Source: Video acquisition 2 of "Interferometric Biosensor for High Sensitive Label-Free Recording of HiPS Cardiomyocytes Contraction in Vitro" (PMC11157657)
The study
The authors culture a monolayer of human iPSC-derived cardiomyocytes on a thin, transparent silicon nitride membrane carrying an array of square gold pads (about 30 µm wide, nanoporous gold on the cell side). The membrane forms one face of an optical cavity, meant for measuring contraction from below on an inverted microscope.

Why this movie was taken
The caption gives only the file name. From the file order and the look of the frames, it is probably the fluorescence or confocal calcium imaging of the cells on the device, not the interference recording; this is unsure. Single green panel, 41 frames, 512 by 512 pixels. The regular squares match the gold pad array; the cells would lie over and between them. If so, green would report a calcium indicator, but the dye is not named in the main text, and why the pads look green is not stated. No drug or pacing is stated for this movie. Frame interval and scale bar are not given.

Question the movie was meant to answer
What can be seen of the cells' fluorescence, over and between the pads, and does it change with time?

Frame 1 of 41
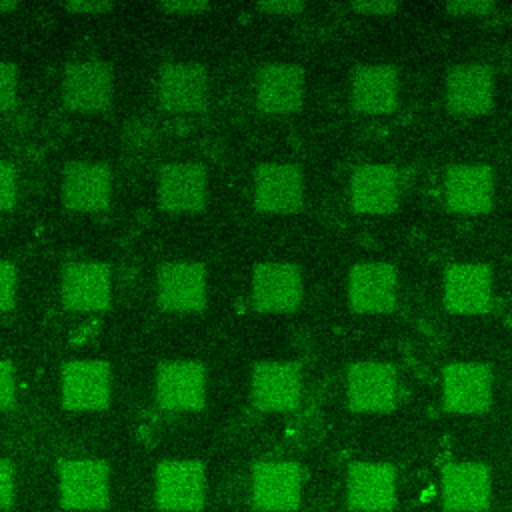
Human iPSC-derived cardiomyocytes form an electrically coupled sheet over the gold pads and the bare membrane between them. In such cells, an action potential opens L-type calcium channels, the entering calcium triggers more release from the sarcoplasmic reticulum through ryanodine receptors, and calcium binding to troponin lets the myofilaments shorten. SERCA pumps and the sodium-calcium exchanger then clear the calcium, while gap junctions pass excitation on, so a healthy monolayer usually beats together without pacing. If the signal here is a calcium indicator, which is likely but unconfirmed, the movie tests whether cells over and between pads show these transients.

In this frame the cells between pads give only a weak, patchy signal, with no clear cell borders or striations. That would fit resting, diastolic calcium, but also poor dye loading or a focal plane at the membrane rather than in the cell bodies, and a single frame cannot separate these. The few compact bright clusters are probably dye held in vesicles, or rounded or dying cell remnants. The pads' even, sharp-edged signal follows the gold rather than any cell outline, so it probably comes largely from reflection or gold luminescence and cannot be read as higher calcium over the pads.

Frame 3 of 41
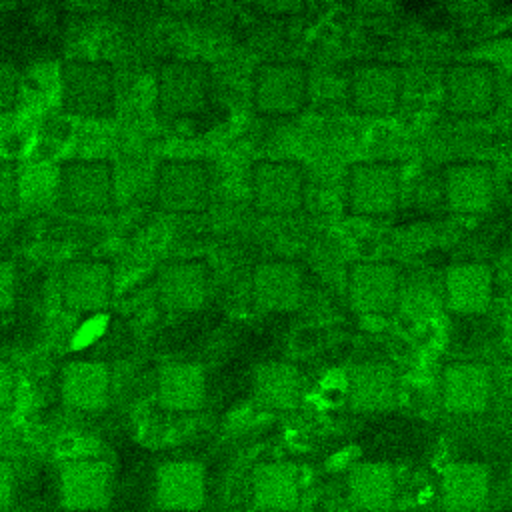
The cardiomyocytes appear to have fired together. In frame 2 only the lowest strip of the sheet has begun to brighten, across its whole width, and by frame 3 the signal has about doubled over nearly all the membrane between the pads. If this is a calcium indicator, the step fits a beat: an action potential spreads through gap junctions, and L-type entry plus ryanodine-receptor release fills the cytosol with calcium. The level strip is probably a top-to-bottom scan reaching its last rows as the cells fired. A wave entering from that edge is less likely, since healthy iPSC-cardiomyocyte sheets conduct at about 9 to 11 cm/s (PMC7844414) and would cross this field, about 0.3 mm judged by the pads, in a few milliseconds.

Cell shapes now emerge, some with dark round interiors, perhaps nuclei or vacuoles. One granular cluster has become a bright spindle, so, correcting my earlier note, it is probably a responsive cell rather than a remnant. Its brightness reaches the recording limit, which may hide texture inside it. Patches that stay dark may be gaps, poorly loaded cells or cells that did not respond.

The pads keep their brightness to within about 5% and look dim only because the cells around them light up. Their dark rims are strips where opaque gold probably shades nearby cells, so the response of cells above the gold is unknown.

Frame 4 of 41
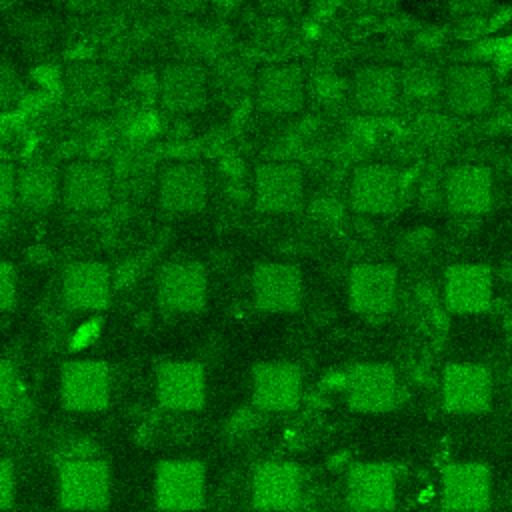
The cardiomyocytes between the pads are losing the signal they gained at frame 3, as expected if a beat is ending and SERCA and the sodium-calcium exchanger are clearing calcium from the cytosol. The fall is uneven: cells in the lowest third of the field keep under a third of their gain, while those in the upper third keep about four fifths. A top-to-bottom scan during the decay would produce this, because the lower cells are read later in the beat. The spindle cell becomes dimmer and granular again.

Clearance alone does not explain everything. Small granules in the sheet sit up to about 3 µm from their resting places while the pads stay put, so the contracting tissue has slid over a fixed grid and has not yet relaxed. Several round patches among the upper cells also brighten while their neighbours dim. They may be nuclei, since nuclear calcium in rat ventricular myocytes rises later and decays more slowly than cytosolic calcium (PMC6373492), or cell parts carried into the optical section. The pads look sharper only because the cells beside them have dimmed. Regular repeats would favour beating.

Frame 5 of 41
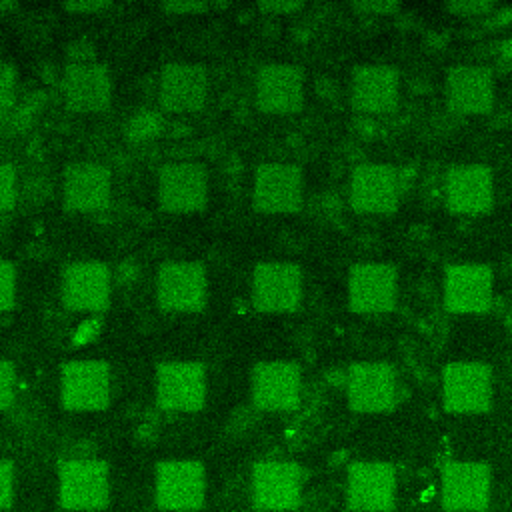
The cardiomyocytes in the upper half now fade as well, so the whole sheet is near its frame 1 level, with about a tenth to a fifth of the gain left. If the signal is a calcium indicator, this is late recovery toward diastole, with SERCA and the sodium-calcium exchanger having removed most of the released calcium. A few cells keep a weak, diffuse glow, most clearly one round patch between upper pads that had brightened late. The spindle cell shrinks to a dimmer, granular patch. A compact granular clump in the lower half barely changes, so it is probably trapped dye or debris rather than a beating cell.

The tissue has relaxed too: granules that were displaced at frame 4 are back at their frame 1 positions. The upper pads stand out again because the cell glow around them has gone, not because the gold has brightened. The lower-then-upper order of fading fits a top-to-bottom scan that read the upper cells earlier in the decay. One return fits a beat; it does not show rhythm.

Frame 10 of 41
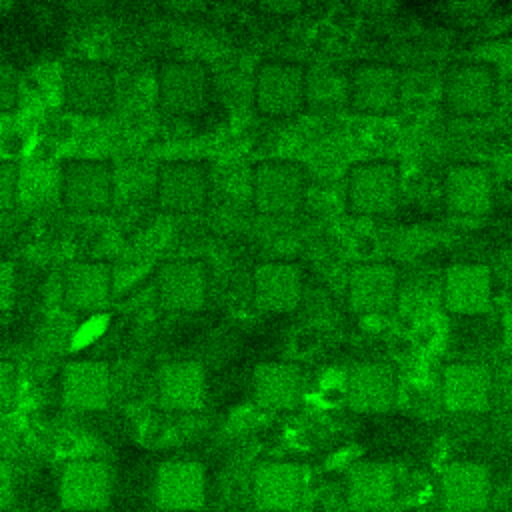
The cardiomyocyte sheet appears to beat again after a quiet interval. Through frames 6 to 9 the cells lose their remaining glow and the spindle cell fades to a faint granular patch, as expected if SERCA and the sodium-calcium exchanger were finishing clearance and the cells rested in diastole. The last rows of frame 9 begin to brighten, and in frame 10 cells across the sheet are lit, a fast rise after slow decay that fits release through ryanodine receptors, if this is a calcium indicator. The spindle cell again fills, while the granular clump barely changes, supporting its reading as debris.

This second event, seven frames after the first, argues against a one-way focus drift, though a single interval cannot establish rhythm. Movement still contributes: granules shift by up to about 3 µm as the tissue contracts, while the pads neither move nor blur. The pads look dim and dark-rimmed because the cells between them are brighter, as before, and cell outlines and dark round interiors emerge. Brightness therefore mixes calcium with sliding of the cells, but gives no sign of a change in focus. Patches that remain dark may be gaps or poorly loaded cells.

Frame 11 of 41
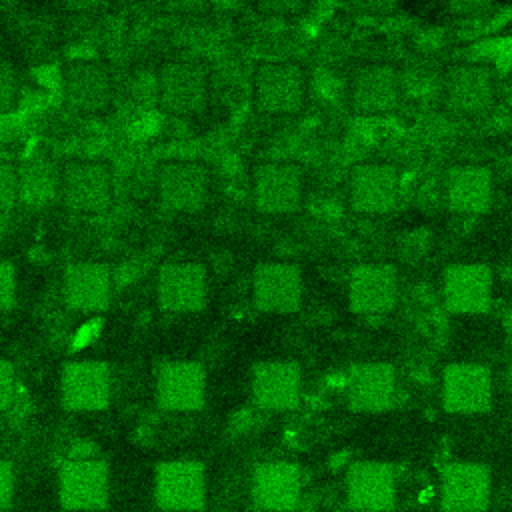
The cardiomyocytes are recovering from their second event, and the sequence closely repeats the first: as between frames 3 and 4, cells in the lower part fade first while many in the upper part stay bright. If this is a calcium indicator, SERCA and the sodium-calcium exchanger are probably emptying the cytosol again. The spindle cell dims and becomes uneven, while the granular clump persists, as before. This repetition strengthens the case for beating, though two events cannot establish a regular rhythm.

The upper cells keep nearly nine tenths of their gain, slightly more than in the first beat. This beat also began later in its scan, with a thinner lit strip in frame 9 than in frame 2, so scan timing predicts the difference. Clearance does not explain the round upper patches that brighten while neighbours dim, at the same places as in frame 4. Delayed nuclear calcium or movement of the cells could produce them. Granules remain displaced by up to about 4 µm, so the tissue is still contracted, while the pads hold their brightness and position.

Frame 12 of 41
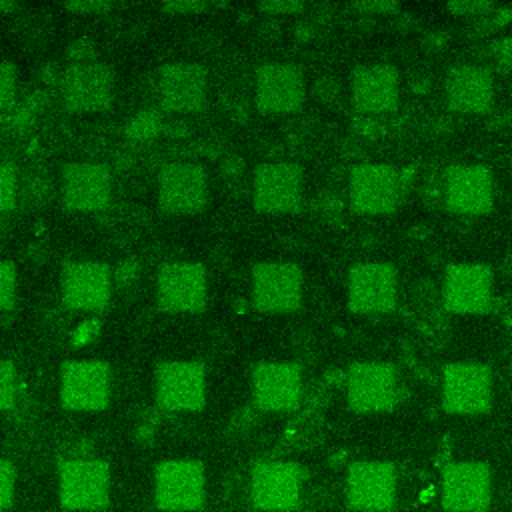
The cardiomyocytes in the upper half now relax too, completing a second event with the same course as the first: a rise in under one frame, then most of the fall over about two. If this is a calcium indicator, most of the released calcium is probably back in the sarcoplasmic reticulum or out of the cells. The lower cells, already dim, lose only a little more. A few upper cells keep a diffuse glow, including the round patch between two pads that was among the brightest at frame 11. That patch rose after its neighbours as well as falling after them, so a late transient, perhaps in a nucleus, explains it better than extra dye alone. The spindle cell shrinks to a dimmer, granular patch, while the debris-like clump stays bright.

Granules carried along by the contraction are back within about a micrometre of their resting places, as if the tissue springs back elastically when tension falls. The upper pads stand out again as the glow around them fades. They are fainter than the lower pads in every frame, which fits uneven illumination or a tilt rather than incomplete relaxation. A third event at a similar interval would test rhythm.

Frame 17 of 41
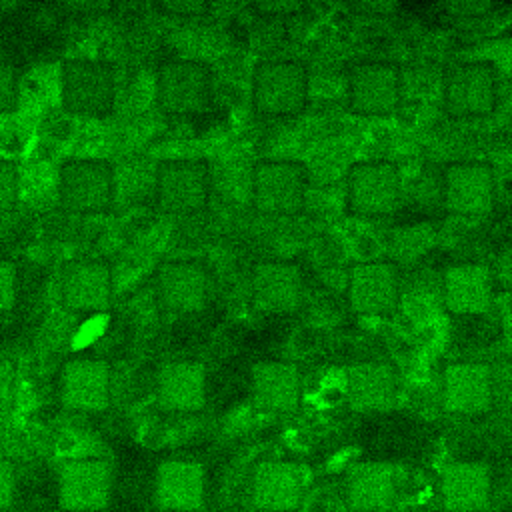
The cardiomyocytes fire a third event, again seven frames after the last, so the sheet now shows a regular rhythm rather than chance repeats. Between events the cells keep fading through frames 13 to 15 and rest with no visible creep upward, as expected if SERCA and the sodium-calcium exchanger had restored diastolic calcium. In frame 16 the lowest tenth of the field already lights up, and in frame 17 cells across the sheet are bright and the spindle cell goes from a faint granular patch to filled. That strip is deeper than the ones in frames 2 and 9, as if the scan had caught this onset slightly earlier.

Spontaneous pacemaking could set this interval. It is common in iPSC-derived cardiomyocytes, which often almost lack inward-rectifier current (PMC4315032), with the HCN current and sarcoplasmic reticulum calcium leak as possible contributors. Unreported pacing would look the same. Granules again shift by a few micrometres, so contraction slides the tissue, while the pads keep their brightness and only lose contrast against the lit cells. The granular clump itself again fails to brighten, as debris should.

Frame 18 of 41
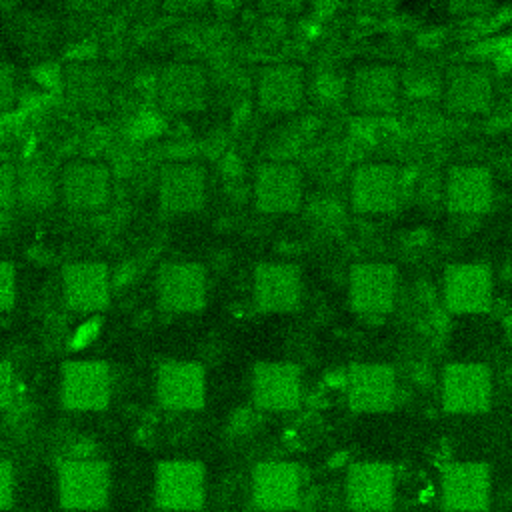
The cardiomyocytes are recovering from their third event, and the lower cells again fade first while many upper cells stay bright. If this is a calcium indicator, SERCA and the sodium-calcium exchanger are probably clearing the cytosol, and the repeated course suggests that release and removal vary little from beat to beat. Upper cells keep about three quarters of their gain, less than in frame 11, as expected if this beat began slightly earlier in the scan.

The spindle cell dims less completely than its neighbours, and its even fill gives way to a streaked interior. Its visible length also drops by about a quarter, whereas a cell relaxing from contraction should lengthen. Its outline therefore probably follows brightness rather than shortening. Granules near it still sit about 2 µm from rest, so the tissue remains partly contracted.

The ring-shaped cell beside one lower pad loses its outline as its bright walls fade, but its core stays dim, which suits a vacuole, a gap or an unresponsive centre better than a nucleus filling late. In the upper half, several round patches brighten again while their neighbours dim. The pads and their shaded rims change only in contrast as cell glow falls.

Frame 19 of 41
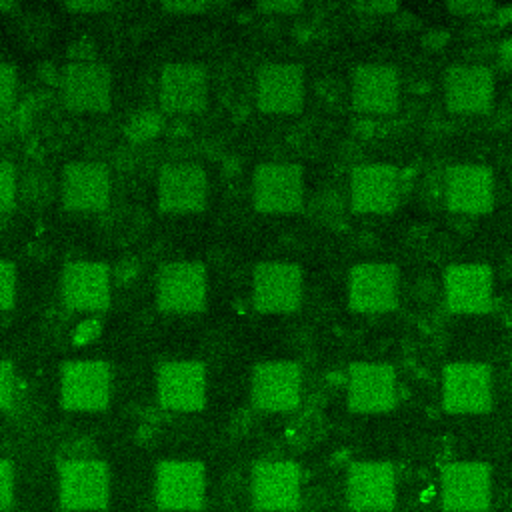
The cardiomyocytes in the upper half now relax, and the sheet completes its third event on the same course as the first two: a rise in under one frame and most of the fall over about two. If this is a calcium indicator, SERCA and the sodium-calcium exchanger have probably removed most of the released calcium, at a pace that varies little from beat to beat.

The round patch between two upper pads that stayed bright at frame 12 again keeps a diffuse glow. It also brightened at frame 18 while the cells around it dimmed, so its whole transient is late, as a nucleus or a slowly responding cell would be. The elongated cells along the upper edge lose most of their outline along with the rest of the upper sheet, so falling calcium may be enough to explain them. Granules displaced at frame 18 are back at rest, which shows that the tissue has relaxed mechanically by now. The upper pads regain clear edges because the glow beside them has gone. The spindle cell shrinks to a granular patch, while the debris-like clump persists.

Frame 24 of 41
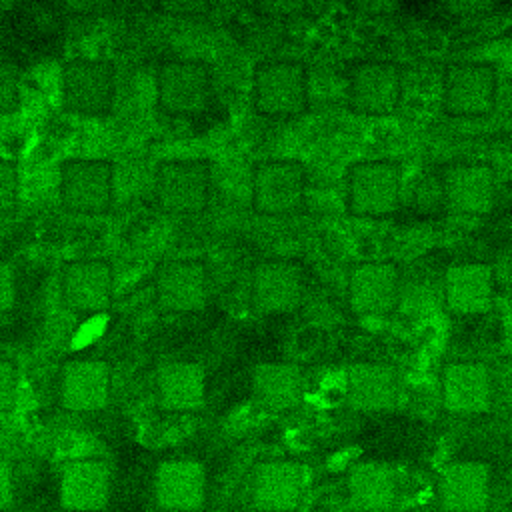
The cardiomyocytes fire a fourth event, once more seven frames after the last, so the rhythm now holds across three intervals that agree to about 2%. Spontaneous pacemaker activity remains a likely driver, though such regularity would also suit unreported pacing.

Before the beat, the lagging patch between two upper pads loses its glow over frames 20 to 22 but stays brighter at rest than its neighbours, by about a third. Extra dye or thickness may therefore contribute to its brightness. It cannot explain the late rise and slow fall, which fit nuclear calcium or slower removal by SERCA and the sodium-calcium exchanger. Tissue movement is a poor explanation for the late loss, because granules already sit at rest through these frames.

The sheet then stays nearly flat until its lowest strip lights in frame 23 and cells everywhere are bright in frame 24, as expected of ryanodine-receptor release if this is a calcium indicator. The spindle cell again fills. The debris-like clump only looks less conspicuous because its surroundings brighten. Contraction shifts granules by up to about 3 µm over unmoved pads, so this rise still mixes calcium with sliding of the cells.

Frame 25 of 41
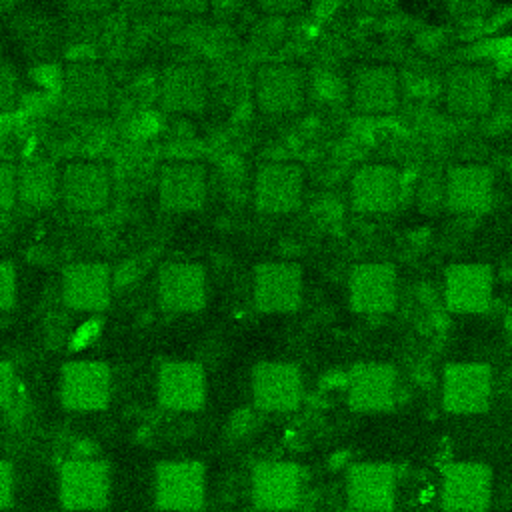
The cardiomyocytes are recovering from their fourth event, again with lower cells fading first while many upper cells stay bright. If this is a calcium indicator, SERCA and the sodium-calcium exchanger are probably clearing the cytosol. The spindle cell dims and its even fill turns mottled, perhaps as dye held in organelles shows through once its signal falls below the recording limit.

Mechanical relaxation is incomplete: granules still sit up to about 3 µm from rest, mostly sideways across the sheet, while the pads stay in place and in focus. The ring-shaped cell beside a lower pad loses its bright outline, and its core stays dim. Round patches among the upper cells brighten at the same places as before. Clearance cannot do that, but late nuclear calcium or cells moving through the optical section could.

The uneven fading looks like scan timing rather than tilt. Each of the four beats began as a level strip at the bottom of the preceding frame, deepest in frame 16 and thinnest in frame 9, and the upper cells kept least signal after the deepest strip and most after the thinnest.

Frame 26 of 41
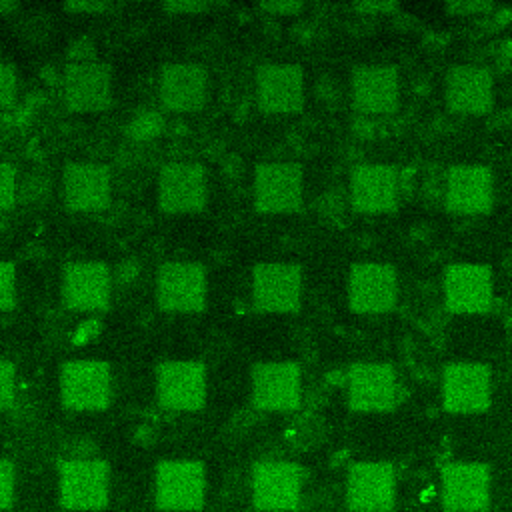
The cardiomyocytes complete their fourth event as the upper half relaxes, with the same rise in under one frame and fall over about two. The lagging patch between two upper pads again keeps a diffuse glow while its neighbours darken, after brightening late at frame 25, so the delay is reproducible there. The elongated cells along the upper edge lose most of their outline with the rest of the upper sheet, and the upper pads stand out as the glow beside them fades.

The tissue also finishes its mechanical return: granules displaced by up to about 3 µm at frame 25 are back within about a micrometre of rest. The fading of the spindle cell and of a rounded cell between lower pads over this step could therefore include both movement and continuing removal of calcium by SERCA and the sodium-calcium exchanger. What glow remains now sits in nearly motionless tissue. If it is a calcium indicator, its further loss should report clearance almost alone. The debris-like clump remains bright.

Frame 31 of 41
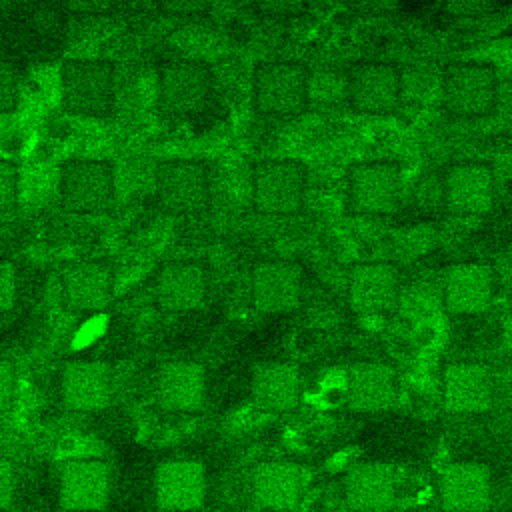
The cardiomyocytes fire a fifth event, and its onset is caught more fully than before. Over frames 27 to 29 residual signal drains from the lagging patch and the spindle cell while granules in the tissue stay still, so this late loss is best read as calcium clearance rather than movement. In frame 30 the lowest sixth of the sheet brightens, with a level edge across its whole width, and by frame 31 cells everywhere are lit. Earlier beats began in the same way in thinner strips, and the edge has moved both up and down between beats. A top-to-bottom scan that happened to be there when the cells fired explains this better than a wave from one side. The four intervals range from about 6.9 to 7.0 frames.

In that strip the cells brighten diffusely while granules among them have barely moved; by frame 31 they are displaced by up to about 3 µm. The signal therefore rises before most of the movement, the order expected if ryanodine-receptor release precedes myofilament shortening, and the strongest support yet for a calcium indicator.

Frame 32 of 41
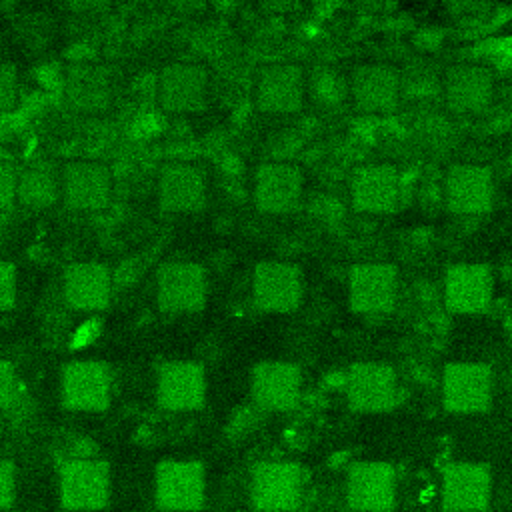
The cardiomyocytes are recovering from their fifth event, with most lower cells already near background and many upper cells still lit, as expected if SERCA and the sodium-calcium exchanger are clearing calcium. The spindle cell loses its even fill, and its upper end fades more than its lower end. The granules that mark it at rest lie closest together at the lower end, so uneven dye probably explains part of this.

Upper cells keep about two thirds of their gain, less than in the matching frames of the four earlier beats. This beat was caught earlier in its scan, in a deeper strip at frame 30, so its recovery is sampled later, and the difference supports scan timing over tilt. The upper pads show weaker rims for the same reason: there is less cell glow beside them for the gold to shade.

The tissue is also further along mechanically. Several granules sit slightly nearer to rest than in frames 11 and 25, though still about 1 to 3 µm away. The lagging patch between upper pads brightens while its neighbours dim, its usual late peak, and the ring-shaped cell's walls fade around a core that stays dim.

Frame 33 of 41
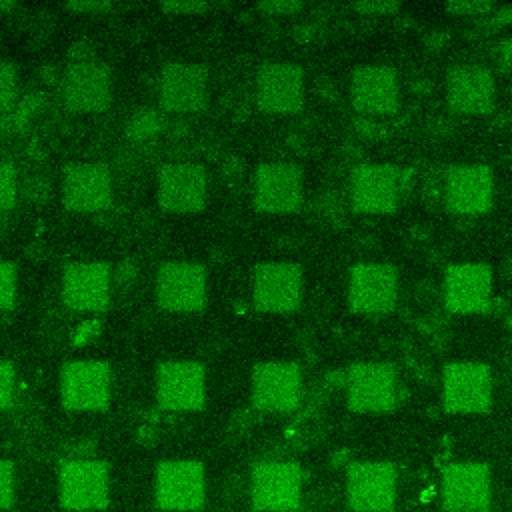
The cardiomyocytes complete their fifth event as the upper half relaxes, again within about two frames of the peak. Granules in the sheet are back at their resting positions, so mechanical relaxation has finished. The uppermost pads regain contrast as the cell glow around them goes. A small, bright sliver-like cell near one edge of the upper sheet loses about three quarters of its remaining signal, the same share as the upper sheet around it. Calcium removal can therefore explain its fading without a special movement.

In the lower half the spindle cell fades to a granular patch and cells around the lower pads lose their glow. If this is a calcium indicator, SERCA and the sodium-calcium exchanger are probably nearing the end of clearance there, although movement over the same step could add to the change. The lagging patch between two upper pads dims but keeps a diffuse glow of nearly half its late peak, its usual slow recovery. The debris-like clump persists.

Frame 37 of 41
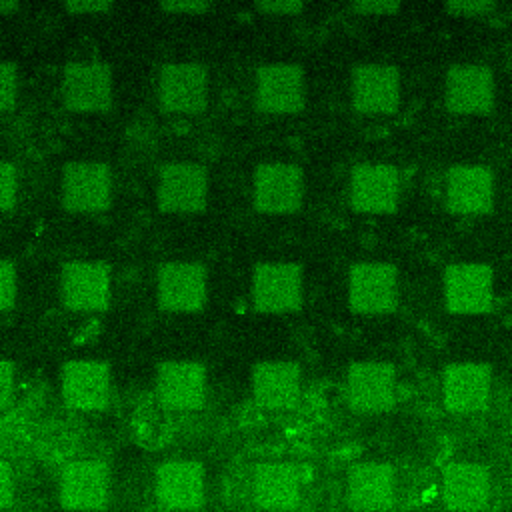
The cardiomyocytes start a sixth event, and the scan appears to catch them partway through firing. Over frames 34 to 36 residual glow drains from the sheet, including the lagging patch between two upper pads, as expected of slow calcium removal in tissue that has stopped moving. In frame 37 cells in the lowest quarter light up across the whole width, while the spindle cell just above stays dim and granular.

Every beat so far has begun in such a level strip, and this one is the deepest, next to a sixth of the field in frame 30. A top-to-bottom scan and a beat interval averaging slightly under seven frames explain the shift, and a wave from the lower edge is not needed.

The step at the edge of the band is steep: cells just below it already hold much of their signal, so the rise takes a small fraction of a frame. Granules in the band have mostly not moved; the debris-like clump near the bottom, read last, has shifted about a micrometre sideways. Calcium release through ryanodine receptors with shortening following shortly after would fit. Pads in the band keep their own brightness and lose contrast only against the lit cells.

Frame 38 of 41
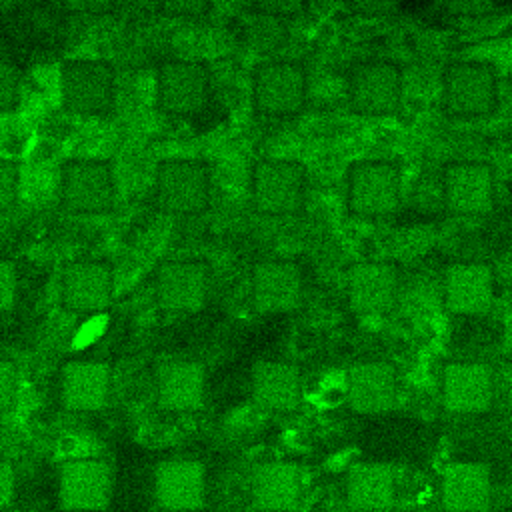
The sixth beat now spans the sheet. Cells in the upper three-quarters, still dark in frame 37, light up. The lowest cells, which fired first on camera, hold about the same level as a frame earlier, and cells near the top of that first band brighten further. If this is a calcium indicator, the upper cells are near peak release, and the lowest ones have probably been read once on the way up and once past their peak. A top-to-bottom scan, reading different beat phases in one frame, explains this without a slow wave.

Contraction is under way: granules that had scarcely moved in frame 37 are now displaced by up to about 3 µm in both halves, while the pads stay in place and keep their brightness. The spindle cell, dim and granular in frame 37, fills. The cell beside a lower pad shows a clear dark interior ringed by bright walls, where frame 37, scanned just as it fired, showed only a patchy glow. A dark patch beside an upper pad gains only about a fifth of what is typical for the sheet, perhaps a gap or unresponsive cell.

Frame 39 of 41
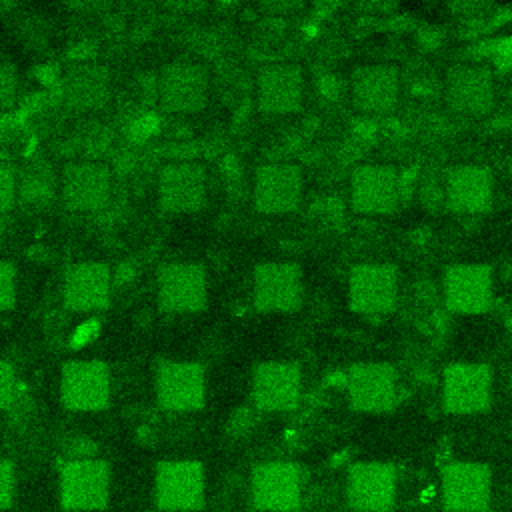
The cardiomyocytes are recovering from their sixth beat, and the lowest third of the sheet has lost about three quarters of its signal between pads. If this is a calcium indicator, SERCA and the sodium-calcium exchanger are probably clearing the cytosol there, while upper cells, scanned earlier in the beat, still hold a patchy glow. That glow is a little over half their gain, the least of the six matching frames, as expected after the earliest-caught onset. The spindle cell turns granular and again fades mainly at its upper end, as in the fifth beat, so that pattern belongs to the cell.

Mechanical relaxation runs alongside: most granules lie nearer to rest than in the same phase of earlier beats. An elongated cell running diagonally between two mid-sheet pads shrinks to a small patch beside one pad, and the lagging patch in the upper sheet becomes brighter than at the peak. Uniform calcium removal would produce neither, but a nucleus whose calcium lags the cytosol could, as could cells sliding through the optical section. The debris-like granules look separate again because the glow around them has fallen.

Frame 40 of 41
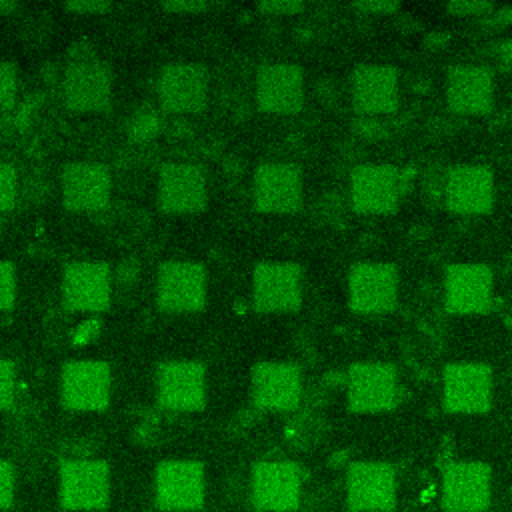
The cardiomyocytes in the upper half finish relaxing, so the sixth beat ends like the others, about two frames after its peak. If this is a calcium indicator, SERCA and the sodium-calcium exchanger have probably cleared most of the released calcium. The lagging patch between two upper pads again holds a diffuse glow, nearly half of its late peak, while its neighbours darken, so its slow recovery is reproducible. The spindle cell dims further to a granular patch.

Granules in the sheet are now back within about a micrometre of rest, so mechanical relaxation is essentially complete. The sliver-like cell, bright in frame 39, nearly vanishes, but it loses about the same share of its signal as the upper sheet around it, which calcium removal could produce without movement out of the section. The top pads regain clear edges as the glow beside them fades, and the gold itself does not change. The debris-like granules stay bright and separate.

